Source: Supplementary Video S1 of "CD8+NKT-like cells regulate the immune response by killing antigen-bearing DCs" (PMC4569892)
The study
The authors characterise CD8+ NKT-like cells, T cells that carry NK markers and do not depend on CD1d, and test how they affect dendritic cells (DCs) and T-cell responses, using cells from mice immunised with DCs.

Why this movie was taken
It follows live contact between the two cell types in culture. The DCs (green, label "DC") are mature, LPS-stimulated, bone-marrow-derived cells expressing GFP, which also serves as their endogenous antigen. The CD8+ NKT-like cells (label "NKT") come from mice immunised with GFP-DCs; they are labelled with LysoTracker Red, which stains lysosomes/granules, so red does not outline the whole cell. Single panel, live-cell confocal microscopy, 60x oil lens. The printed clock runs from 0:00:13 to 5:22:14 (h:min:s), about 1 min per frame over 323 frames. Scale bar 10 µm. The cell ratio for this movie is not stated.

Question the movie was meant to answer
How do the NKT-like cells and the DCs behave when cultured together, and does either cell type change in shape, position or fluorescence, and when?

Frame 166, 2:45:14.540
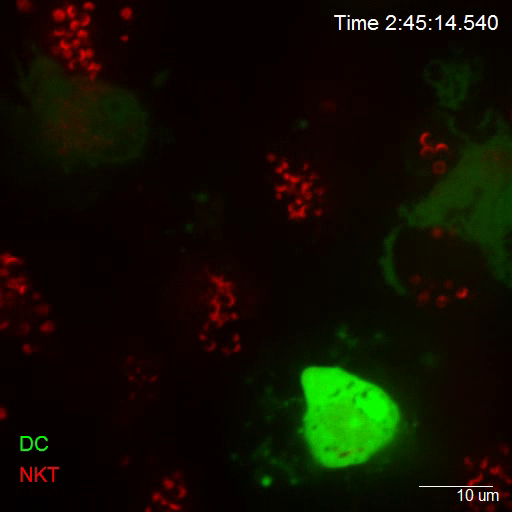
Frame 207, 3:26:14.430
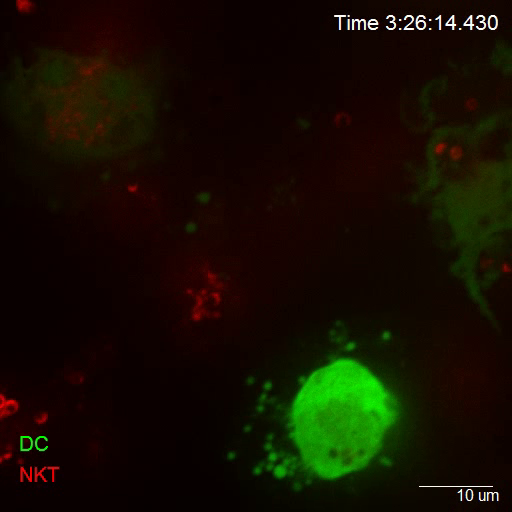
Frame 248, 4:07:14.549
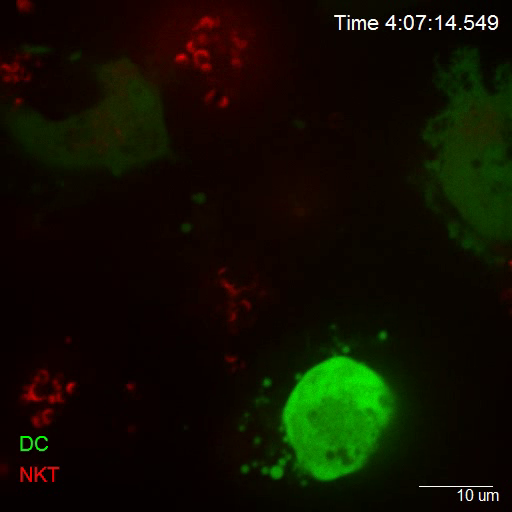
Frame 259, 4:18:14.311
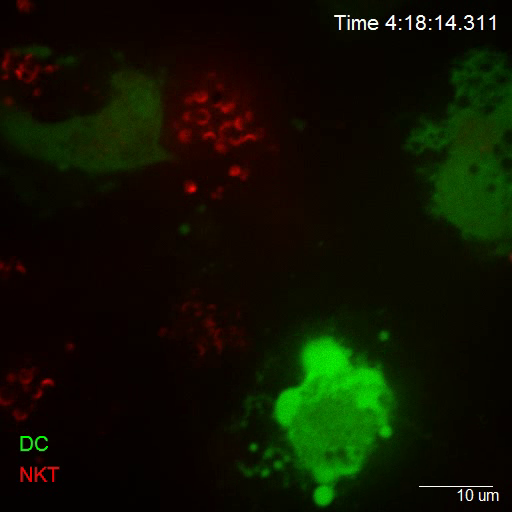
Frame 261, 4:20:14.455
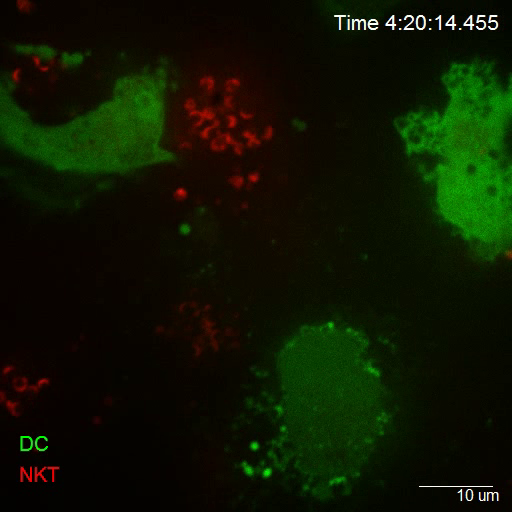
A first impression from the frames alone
A collapsed DC stays sealed for about 90 minutes before abrupt blebbing and emptying. The frames show collapse by 2:45, then a rounded, GFP-filled body until 4:14, followed by blebbing at 4:16 and near-complete GFP loss by 4:20. The folded and left DCs also contract before losing GFP, but with shorter delays. The long plateau suggests at least two separable steps: early loss of spreading, then membrane failure. Membrane repair, a death-signalling threshold, slow energy loss or a later hit could set the delay. Pathway identity is not visible.

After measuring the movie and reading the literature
Shrunken immune cell lingers, swells, then bursts
One dendritic cell cultured with killer cells shrank, kept most of its green protein for about 90 minutes while slowly swelling, and then blebbed and emptied within about five minutes; what set the delay is not shown.

No test of cause can be run here: there is no viability dye, death reporter, z-stack, NKT membrane label or unexposed-DC movie. What can be checked is shape, retained GFP and neighbours.

The large dendritic cell does what the first reader saw. It shrinks slowly for over two hours, then loses nearly half its footprint in about 18 minutes (264 to 143 µm2, frames 148-166). One large bleb forms and is taken back without emptying the cell. It stays a smooth GFP-filled body to frame 256, blebs at 257 and is almost empty at 261. Of three DCs measured, only this one waits about 90 minutes; the others lose GFP about 10-25 minutes after reaching minimum size or starting to bleb.

Two corrections follow. First, 'sealed' cannot be read from brightness, because the display rescales to the brightest object. Against two dim DCs, mean GFP falls 44% and 32%, and summed GFP 22% and 7%, while area grows 43%. Most GFP is retained; a slow partial leak remains possible. Second, the interval is not a quiet plateau: the cell grows, is flat for about half an hour, then grows again from frame 229-237, the range given by nine fits. Flattening in z could account for part of this.

A second NKT cell arrives at about that bend: it enters at 226-230, comes within 4.2 µm at 236 and lingers out of focus to about 244. Blebbing follows 20 minutes after the closest approach. The first reader's 'later hit' is therefore open. But it is one visit to one cell; about two thirds of the swelling happened earlier, with no granules within 6 µm in 62 of 62 frames; the bend may precede the closest approach; and contact is not visible. I give this 0.3. In the left DC a newly visible NKT cell also precedes swelling, but another was already beside it. The upper-left DC lost GFP without swelling in plane, which counts against swelling as a general step.

The paper says only that DCs are killed within two hours, and Figure 5d stops at 2:24, before this sequence. The nearest opened work, PMC9043813, describes shrinkage-type death followed by sudden fluorescence loss with larger volume, and times the gap; additive hits with long lags are in PMC8410835. What is new is one dendritic-cell example with its area course. The mechanism (repair, threshold, energy loss or later hit) is untested. The useful next step is to compare revisited with unvisited collapsed DCs, using a viability dye, calcium reporter and z-stacks.

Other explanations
(a) A later NKT hit triggered lysis, ~0.3, 1 of 1 revisit. FOR: an NKT cell enters at 226-230, comes closest at 236 (4.2 µm granule to DC edge), remains as an out-of-focus halo to ~244; area bends upward at 229-237; blebs ~20 min after closest approach. Left DC: granules of a second NKT cell come into focus beside its fragments at ~109-115, swelling follows from ~118, but another NKT cell was beside that DC throughout, so this is confounded. AGAINST: about 39 of the 61 µm2 of swelling came before, between 166 and 208, when granules were within 6 µm in 0 of 62 frames (166-227); only 3 of 17 visit frames had granules within 6 µm; in narrower windows the bend precedes closest approach by 3-7 min; coincidence is not rare (visit ~16 of ~50 min, rough 1 in 3). Contact itself is not visible because only granules are labelled.
(b) Membrane repair postponing lysis: one bleb was resorbed; otherwise untested, ~0.15 as the main cause of delay.
(c) Slow energy or ion failure: fits slow swelling; describes the swelling rather than its trigger; untested.
(d) Imaging or culture stress unrelated to NKT cells, ~0.15: no unexposed DCs in this imaging. Fig 5b shows DC numbers kept with non-matching NKT cells, on another microscope.
(e) Display or focus artefact as the whole account, <0.05: scaling is real but shape, blebs and emptying do not depend on it.

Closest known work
Nearest: PMC9043813 (opened): CTL-killed NALM6 cells followed singly; apoptosis, then secondary necrosis recognised by a sudden fluorescence drop with increased volume; the interval between them is quantified. Same order; differs in target type and in having a caspase reporter. What is left as new: one example in a dendritic cell, with its area course.
PMC8410835 (opened): lag from CTL binding to death 1.8 ± 1.5 h in the adherent tumour co-culture, <5-25 min reported for leukocyte targets; sublethal hits add up (damage half-life ~57 min). Same idea as rival (a); scores apoptosis, not a collapsed stage.
PMC7386628 (opened): simulations of multiple-hit, delayed killing.
PMC10657445 (opened): swelling activates NINJ1 in MEFs; same order of swelling before permeabilisation.
PMC8720079 (opened): GSDME shortens the intact PS-positive stage.
PMC6092488 (opened): NK-killed HeLa round and shrink ~20 min after reporter cleavage.
No DC-target equivalent found in titles and abstracts; none of those was opened.

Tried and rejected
Corrected from the first version: 'swelling before loss in 3 of 3' is 2 of 3, because own-median contours show no re-swelling in the upper-left DC; the late-hit rival was lowered from 0.45 to 0.3; the dilution prediction is now a range; and the bend is frame 229-237, not exactly 233.
Rejected: raw brightness as a test of sealing (per-frame scaling); fixed-threshold circularity (fragments included); vacuole area (noisy); loss of red puncta in the DC at ~166 as lysosome damage (faint puncta still seen at 198-214 and red scaling shifts); linking the first swelling to the right-hand red halo (swelling starts earlier). Repeated frames: none, all consecutive differences are above 1 grey level.

